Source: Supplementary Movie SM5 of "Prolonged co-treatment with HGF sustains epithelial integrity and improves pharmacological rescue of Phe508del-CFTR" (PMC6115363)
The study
The authors test whether hepatocyte growth factor (HGF) alters the rescue of the mutant chloride channel Phe508del-CFTR by the drugs VX-809 (corrector) and VX-770 (potentiator) in cultured human epithelial cells.

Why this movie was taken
It is one of five example recordings (SM1-SM5) of an iodide influx assay. CFBE bronchial epithelial cells expressing Phe508del-CFTR and a halide-sensitive YFP (green, dimmed by iodide entering the cell) were grown as a polarized layer on a porous filter. Frames are confocal XZ (side-view) images, 10x objective, single panel. After about 10 s of baseline, iodide saline with 5 µM forskolin, with or without 10 µM VX-770, was pumped onto the apical side. Treatments were 48 h DMSO or VX-809, with or without HGF for the last 24 h, with or without CFTR inhibitor 172. The caption does not give this movie's condition; from file order it may be VX-809 + HGF + VX-770 with inhibitor, but this is unsure. Printed clock 00:00 to 01:59 (min:s), 120 frames. Scale bar length not stated.

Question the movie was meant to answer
Does YFP fluorescence change after iodide is added in this condition, and if so how fast and by how much?

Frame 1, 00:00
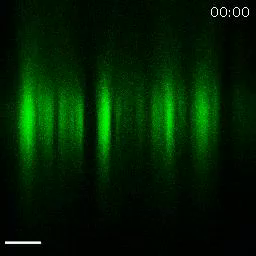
These bronchial epithelial cells form a polarized layer on a filter, with tight junctions normally separating the apical face, where CFTR works, from the basolateral side. Phe508del misfolds CFTR, so most of it is degraded before reaching the surface, and the channels that do arrive open poorly. In other work, VX-809 improves folding and delivery, VX-770 raises channel opening, and HGF signalling through Rac1 helps anchor the rescued channel at the membrane. Forskolin will raise cAMP so that PKA phosphorylates CFTR and permits gating. Apical iodide can then enter through open channels, bind YFP in the cytosol and dim it, so the rate of dimming reports apical halide conductance. Inhibitor 172, if present here, should slow that entry.

At 00:00 the cells are at baseline, before iodide, and their YFP is still bright. Several cells or small clusters glow strongly beside much fainter neighbours, which probably reflects unequal YFP expression rather than unequal CFTR activity. The dark gaps could be cells with little YFP or breaks in the layer; this frame cannot tell. The 10x objective stretches the signal along the depth axis, so its height does not give cell height. Each cell's later brightness must therefore be compared with its own starting level.

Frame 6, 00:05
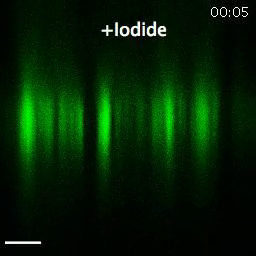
The epithelial cells hold a steady baseline through these five seconds: the strong and weak YFP expressors keep the same brightness relative to their own starting levels, within about 1% once shared movement along the depth axis is allowed for. The whole layer already jitters along that axis before any iodide, so this movement is not a response to it. Cytosolic halide is therefore probably stable, but five seconds is too short to show a bleaching loss of a few percent per minute.

The iodide label first appears at 00:05, earlier than the roughly 10 s baseline described, so it may mark the start of pumping rather than full exchange at the apical face. Iodide must first reach the membrane and find open channels. A delay is not inevitable, however: in another recording of the series, whose treatment is also unconfirmed, YFP has already dimmed by about 4% when the label has been up for one second. The unchanged signal here says little yet about rescue or inhibition, but it gives each cell a reference for the coming response.

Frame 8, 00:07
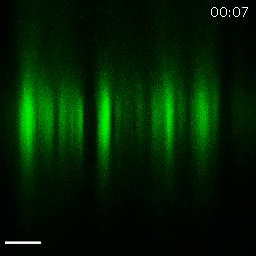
The epithelial cells have not yet accumulated enough iodide to quench their YFP measurably. Two seconds after the iodide label appeared, strong and weak expressors alike keep their starting brightness, and the layer as a whole is unchanged to within about 0.5%. The label's disappearance by 00:07 probably just ends the announcement of the addition and does not mean iodide has been removed.

If iodide has already reached the apical membrane, this steadiness argues against a large anion conductance already open, whether through CFTR or another channel, because YFP responds quickly once halide enters the cytosol. Another recording of the series shows what such a conductance looks like: its cells have lost about 7% by this time, so iodide delivery and CFTR opening can both be fast in this assay. Incomplete mixing over this filter, or a slower forskolin response in these cells, would still look the same as block by inhibitor 172 two seconds in.

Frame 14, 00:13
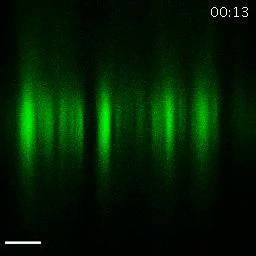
The epithelial cells still keep iodide low enough that their YFP shows no clear quenching eight seconds after the label appeared. Averaged over the last few seconds to 00:13, the layer is within about 1% of its starting brightness. The whole layer jumps slightly along the depth axis, so dimming must be judged over each cell's full depth.

If iodide has reached the apical face, its entry is slow, because accumulating it requires an open anion pathway plus charge balance, mainly by chloride leaving in exchange or cations entering. Phe508del-CFTR blocked by inhibitor 172 would limit that exchange, as would too few channels at the surface. Slow activation is a weaker explanation than it might seem: the fastest-quenching recording of the series has lost about 15% by this clock time. A slow cAMP response in these particular cells remains possible. The steadiness therefore weighs against a large conductance, whether resting or quickly activated, but it does not identify the treatment.

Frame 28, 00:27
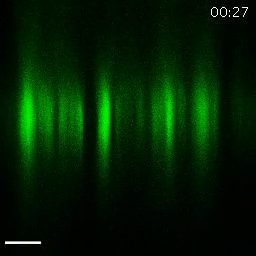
The epithelial cells let in little iodide up to 00:27, 22 seconds after the label appeared. No quenching is obvious by eye, but averaged over several seconds the layer is now about 2% dimmer than at the start. The loss is small and similar across cells, roughly 0.5–3%, with no abrupt onset. It could be slow iodide entry or YFP bleaching, which affects these YFP variants in other work (PMC4047046). The brightest cells are not clipped in these images, so a large loss is not hidden there. The layer jumps back along the depth axis relative to 00:13, which is jitter and not a steady drift.

Slow solution exchange is becoming a weaker explanation, though mixing over the filter was not measured; in the fastest-quenching recording of the series YFP is down by nearly a quarter by now. More likely, apical anion conductance remains low, so little iodide can exchange for cytosolic chloride. Inhibitor 172 holding phosphorylated CFTR closed would do this, as would too little rescued channel at the surface. Delayed CFTR activation remains possible but would have to be specific to this layer.

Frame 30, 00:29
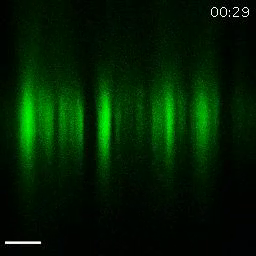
The epithelial cells show no clear further iodide accumulation over these two seconds: weak, intermediate and strong YFP expressors all keep about the same brightness at 00:29. Signal fades slightly along one edge of the layer but extends further at the opposite edge, in every cell together, so this is the layer shifting along the depth axis and not quenching.

Iodide entering through apical CFTR should not leave a lasting dim band beneath that membrane. Small anions spread through a cell of this size in well under a second, and YFP is itself mobile in the cytosol, so real quenching should lower the signal through the cell's whole depth. No cell shows that here. Apical halide entry is therefore probably still slow, but two more seconds cannot distinguish inhibitor 172 block from too few rescued channels or CFTR activation that is still developing.

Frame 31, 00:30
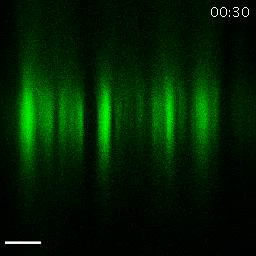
The epithelial cells show no visible step in iodide entry over this one second. Weak, intermediate and strong YFP expressors keep about the same brightness through their depth at 00:30, and their ranking is unchanged. The signal again moves slightly along the depth axis in all cells together, which fits the filter flexing or focus drifting. Swelling or shrinkage of individual cells would more likely change their YFP intensity, by diluting or concentrating it, and no such change is apparent.

Apical iodide–chloride exchange therefore probably remains slow 25 seconds after the label appeared. If many phosphorylated CFTR channels had just opened, quenching would still build up over several seconds as iodide accumulated, so one second is too short to exclude the start of activation. Inhibitor 172 block, scarce surface channels and delayed PKA activation all remain possible.

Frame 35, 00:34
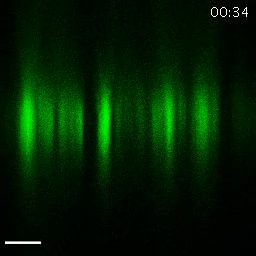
The epithelial cells still do not accumulate enough iodide to quench their YFP visibly. From 00:30 to 00:34, weak, intermediate and strong expressors keep about the same brightness within the frame-to-frame noise, apart from a slight shared shift along the depth axis. This weakens the possibility left open at 00:30 that many CFTR channels had just opened, because four seconds of brisk iodide–chloride exchange should have begun a steady decline.

No cell dims ahead of its neighbours either. Rescue of Phe508del-CFTR can differ between cells, so a few highly conductive cells might have quenched early, and none does so visibly. The low conductance therefore seems common to the cells with measurable YFP, as expected if inhibitor 172 reaches all their apical membranes. Uniformly poor rescue, or PKA activation still developing 29 seconds after the iodide label appeared, would look the same.

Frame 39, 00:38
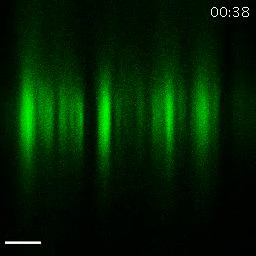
The epithelial cells still show no visible quenching from 00:34 to 00:38, 33 seconds after the iodide label appeared. Weak and intermediate YFP expressors, in which a loss would not be hidden by saturation, stay within the frame-to-frame noise. The one change is a small shift along the depth axis that all cells share, so it comes from the filter or focus.

This steadiness probably limits how much iodide has built up. In other work, YFP variants made for this assay lose about half their fluorescence at a few millimolar iodide, so cytosolic iodide here is probably well below that, if this YFP is similar. Other apical anion routes, such as calcium-activated chloride channels, must then also be contributing little; forskolin does not directly open those. Inhibitor 172 block and scarce surface CFTR both remain possible, while slow PKA activation becomes somewhat less likely as the sole cause.

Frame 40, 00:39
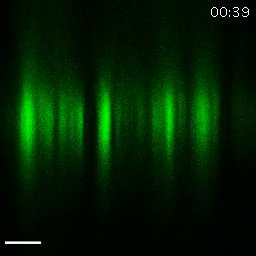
The epithelial cells show no measurable step in iodide entry over this one second. Weak and intermediate YFP expressors keep about the same peak brightness at 00:39. The signal fades along one edge of the layer and holds or extends at the other, in all cells together, so the layer has again shifted along the depth axis, which is not quenching.

The halide-sensitive YFPs used in such assays also bind chloride, but more weakly than iodide (PMC3597608), so even a one-for-one exchange of chloride for iodide should dim them. The near-steady signal therefore probably reflects little net exchange, and is unlikely to come from brisk exchange that the sensor misses. One second adds almost nothing to the choice between inhibitor 172 block and scarce surface Phe508del-CFTR. Averaged over several seconds, the layer is about 2% below its starting brightness, which leaves room only for a slow leak or mild bleaching.

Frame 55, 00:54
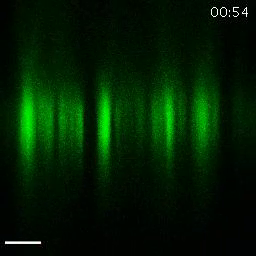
The epithelial cells still do not build up enough iodide to quench their YFP visibly, now 49 seconds after the iodide label appeared. From 00:39 to 00:54, weak and intermediate expressors show no sustained fall beyond the frame-to-frame noise. All cells shift together along the depth axis and partly back, whereas iodide entry through CFTR should lower the signal progressively.

A forskolin response that was merely delayed should probably have begun to show by now, since in other work cAMP and PKA activate CFTR within tens of seconds. Closed or scarce apical channels therefore become more likely, as with inhibitor 172 block or poor Phe508del-CFTR rescue. YFP reports net accumulation, however, so iodide leaving across the basolateral membrane could mask slow apical entry. Such an exit would have to match entry closely in every measurable cell, which makes brisk influx unlikely but leaves a small leak possible.

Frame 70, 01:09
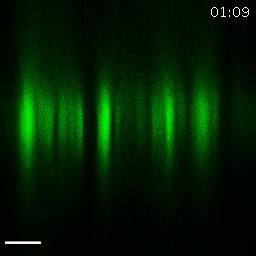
The epithelial cells still keep iodide from building up enough to quench their YFP visibly, 64 seconds after the label appeared. From 00:54 to 01:09 the layer loses only about 1% more, bringing the total to about 3%. The loss is shared by strong and weak expressors, and no cell starts a steep decline. Shifts along the depth axis are again common to all cells.

A full minute without brisk quenching makes slow cAMP and PKA signalling alone a poor explanation, and fits apical CFTR that is mostly closed or scarce. If VX-770 is present, it can raise the opening only of phosphorylated channels already at the surface, so it would not overcome poor delivery; inhibitor 172 could keep even well-rescued channels shut. The cells also retain their YFP, so their membranes are probably intact, and lack of quenching is not a sign of dying cells. Nothing in this recording alone shows that its YFP responds to iodide, but in another recording of the series YFP has fallen by about a third by this time, so a failing sensor is an unlikely general cause.

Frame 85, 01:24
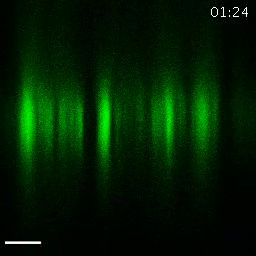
The epithelial cells still show no clear iodide quenching at 01:24, 79 seconds after the label appeared. From 01:09 to 01:24 their YFP changes by less than 1%, leaving a total loss of about 3–4% since the start. The small redistribution of signal along the depth axis is shared by all cells, so it does not reflect iodide entry.

The gentle loss is similar in proportion for bright and faint cells, as expected of bleaching, though an even, slow halide leak would look the same. Halide-sensitive YFPs also dim when the cytosol acidifies, so the nearly steady signal suggests that pH is not changing much either, unless a pH rise happens to offset slow iodide entry. Low net influx remains the simpler explanation. In other work, inhibitor 172 stabilizes CFTR's closed state and cuts its current by about 96% (PMC10927578), so it could block influx even if VX-809 and HGF had increased the number of channels at the surface. This recording measures conductance and not channel number, so it still cannot separate block from poor rescue.

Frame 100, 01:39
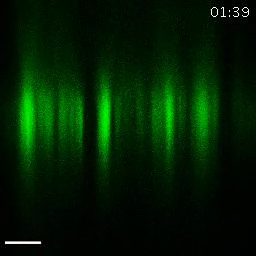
The epithelial cells still do not accumulate enough iodide to quench their YFP visibly at 01:39, 94 seconds after the label appeared. From 01:24 to 01:39 the layer loses a little less than 1%, for a total of about 4%, and every cell's signal shifts slightly along the depth axis together.

A lack of driving force is an unlikely reason. In a later study using this assay, iodide was about 100 mM in the well (PMC8727755), so if the same holds here iodide should be far more concentrated outside than in the cytosol. The cell's negative interior, which opposes anion entry, would probably not cancel so steep a gradient. The limit is therefore more likely the apical membrane's low anion conductance, from blocked or scarce CFTR. Iodide leaking between the cells could also enter basolaterally through anion exchangers, so the small loss suggests that this route adds little as well, as expected if the tight junctions hold. Block and poor rescue remain unresolved.

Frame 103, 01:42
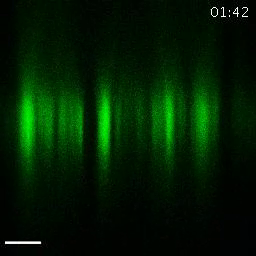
The epithelial cells show no detectable new iodide entry over these three seconds. Weak and intermediate YFP expressors keep their brightness within the frame-to-frame noise to 01:42, now 97 seconds after the iodide label appeared. The signal fades along one edge of the layer in every cell at once while the peak brightness holds, so this is again a shared shift along the depth axis and not quenching.

One refinement concerns the driving force. In other airway epithelia, cAMP also opens basolateral potassium channels, which makes the cell interior more negative and opposes net anion entry. If forskolin does that here, it could slow iodide influx somewhat. Open CFTR would still let iodide exchange for chloride leaving the cell, however, so this effect alone probably could not keep YFP so steady. Low apical conductance remains the better explanation, with inhibitor 172 block and scarce surface channels still unresolved.

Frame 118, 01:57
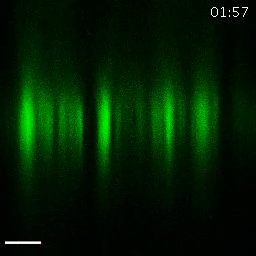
The epithelial cells reach 01:57, 112 seconds after the iodide label appeared, with no visible iodide quenching. For the movie's question, averaging reveals a gentle loss of about 5% since the start, between roughly 3 and 6% in different cells, at about 2–3% per minute overall and without a steep phase after iodide. Bleaching or slow halide entry could each account for it, and this recording cannot divide them, so iodide caused at most this small dimming.

The apical membrane therefore probably stayed poorly permeable to iodide throughout, despite forskolin. In the fastest-quenching recording of the series, YFP has fallen by about 37% by this time. If that layer is the uninhibited partner of this one, which is not confirmed, the difference can be credited mainly to CFTR that inhibitor 172 blocks, and other routes carry little iodide. If inhibitor was absent here, poor Phe508del-CFTR rescue would be the likelier explanation. This recording alone cannot decide, and it neither supports nor weakens an HGF effect on rescue.

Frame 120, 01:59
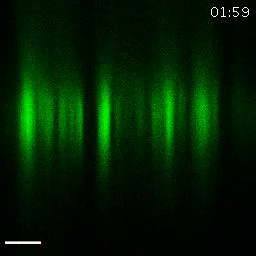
The epithelial cells end the recording, 114 seconds after the iodide label appeared, without visible iodide quenching. From 01:57 to 01:59, weak and intermediate YFP expressors stay within the frame-to-frame noise, and the only change is another small shift along the depth axis shared by all cells.

The cells flanking the dark gaps stay as steady as the rest. If any gap were a real break in the layer, iodide could reach their basolateral sides directly, so their steadiness would suggest little basolateral entry too; if the gaps are cells with little YFP, it says nothing about that route. The picture therefore remains one of low net iodide entry, probably because apical CFTR is closed or scarce. Separating inhibitor 172 block from poor Phe508del-CFTR rescue would need a matched layer without inhibitor, ideally with surface CFTR measured separately.

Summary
CFBE bronchial cells form a polarized layer in which apical CFTR lets anions cross when PKA has phosphorylated it and its gate opens. Phe508del leaves few channels at the surface, and these open poorly. In other work, VX-809 improves delivery, VX-770 improves opening, and inhibitor 172 holds the channel closed (PMC10927578). Iodide entering the cytosol quenches YFP, so dimming reports net halide entry.

At 00:00 the cells differed widely in YFP brightness, probably through unequal expression. The iodide label appeared at 00:05. No quenching was visible by eye at any time, but averaging shows a slow loss shared by all cells: about 2% by 00:27, still about 2% at 00:54, and about 5% by 01:57. There was no steep phase after iodide. The absence of brisk quenching over nearly two minutes makes delayed PKA activation alone a poor explanation. The layer jittered along the depth axis in all cells together, even before iodide, so this is not iodide entry. Apical anion conductance therefore probably stayed low throughout, because CFTR was blocked or scarce.

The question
YFP changes very little after iodide in this condition. It falls by about 5% in two minutes, roughly 3–6% in different cells and about 2–3% per minute. This is an upper limit on quenching, because bleaching could cause some or all of it and five seconds of baseline is too short to tell. The same measurement in the other recordings gives losses of about 8, 18, 22 and 37% (SM1 to SM4). SM4 begins to dim within about a second of its label, at first by more than 1% of its starting signal per second. The assay can therefore deliver iodide and report its entry quickly, which makes incomplete delivery or an unresponsive sensor unlikely here, though neither was tested in this well. Loss here is lowest of the five, as expected if inhibitor 172 is blocking rescued CFTR, but the conditions are unconfirmed and poor rescue could also give little quenching. This movie alone says nothing about HGF.

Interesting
Neighbouring cells keep very different YFP levels throughout. This probably reflects uneven reporter expression (fairly sure), but unequal resting chloride or pH could contribute. A co-expressed halide-insensitive fluorescent protein would separate these.

Bright and faint cells lose a similar small fraction of their YFP, and none quenches well ahead of its neighbours. This may mean shared bleaching over a uniformly low conductance (moderately sure), or a slow leak common to all cells. A recording with chloride saline in place of iodide would show the bleaching alone, and single-cell traces with and without inhibitor, followed by surface CFTR staining, would test whether block or poor rescue keeps the conductance low. Adding iodide with ATP or ionomycin would show whether calcium-activated channels can still quench this YFP.

A dark, sharp-edged gap persists between bright cells, and its neighbours lose no more than the rest. It may be a cell with little YFP, or a break through which iodide could reach basolateral membranes (unsure which). A membrane dye, ZO-1 staining and resistance measurements would distinguish these, and basolateral iodide would test entry by that route.

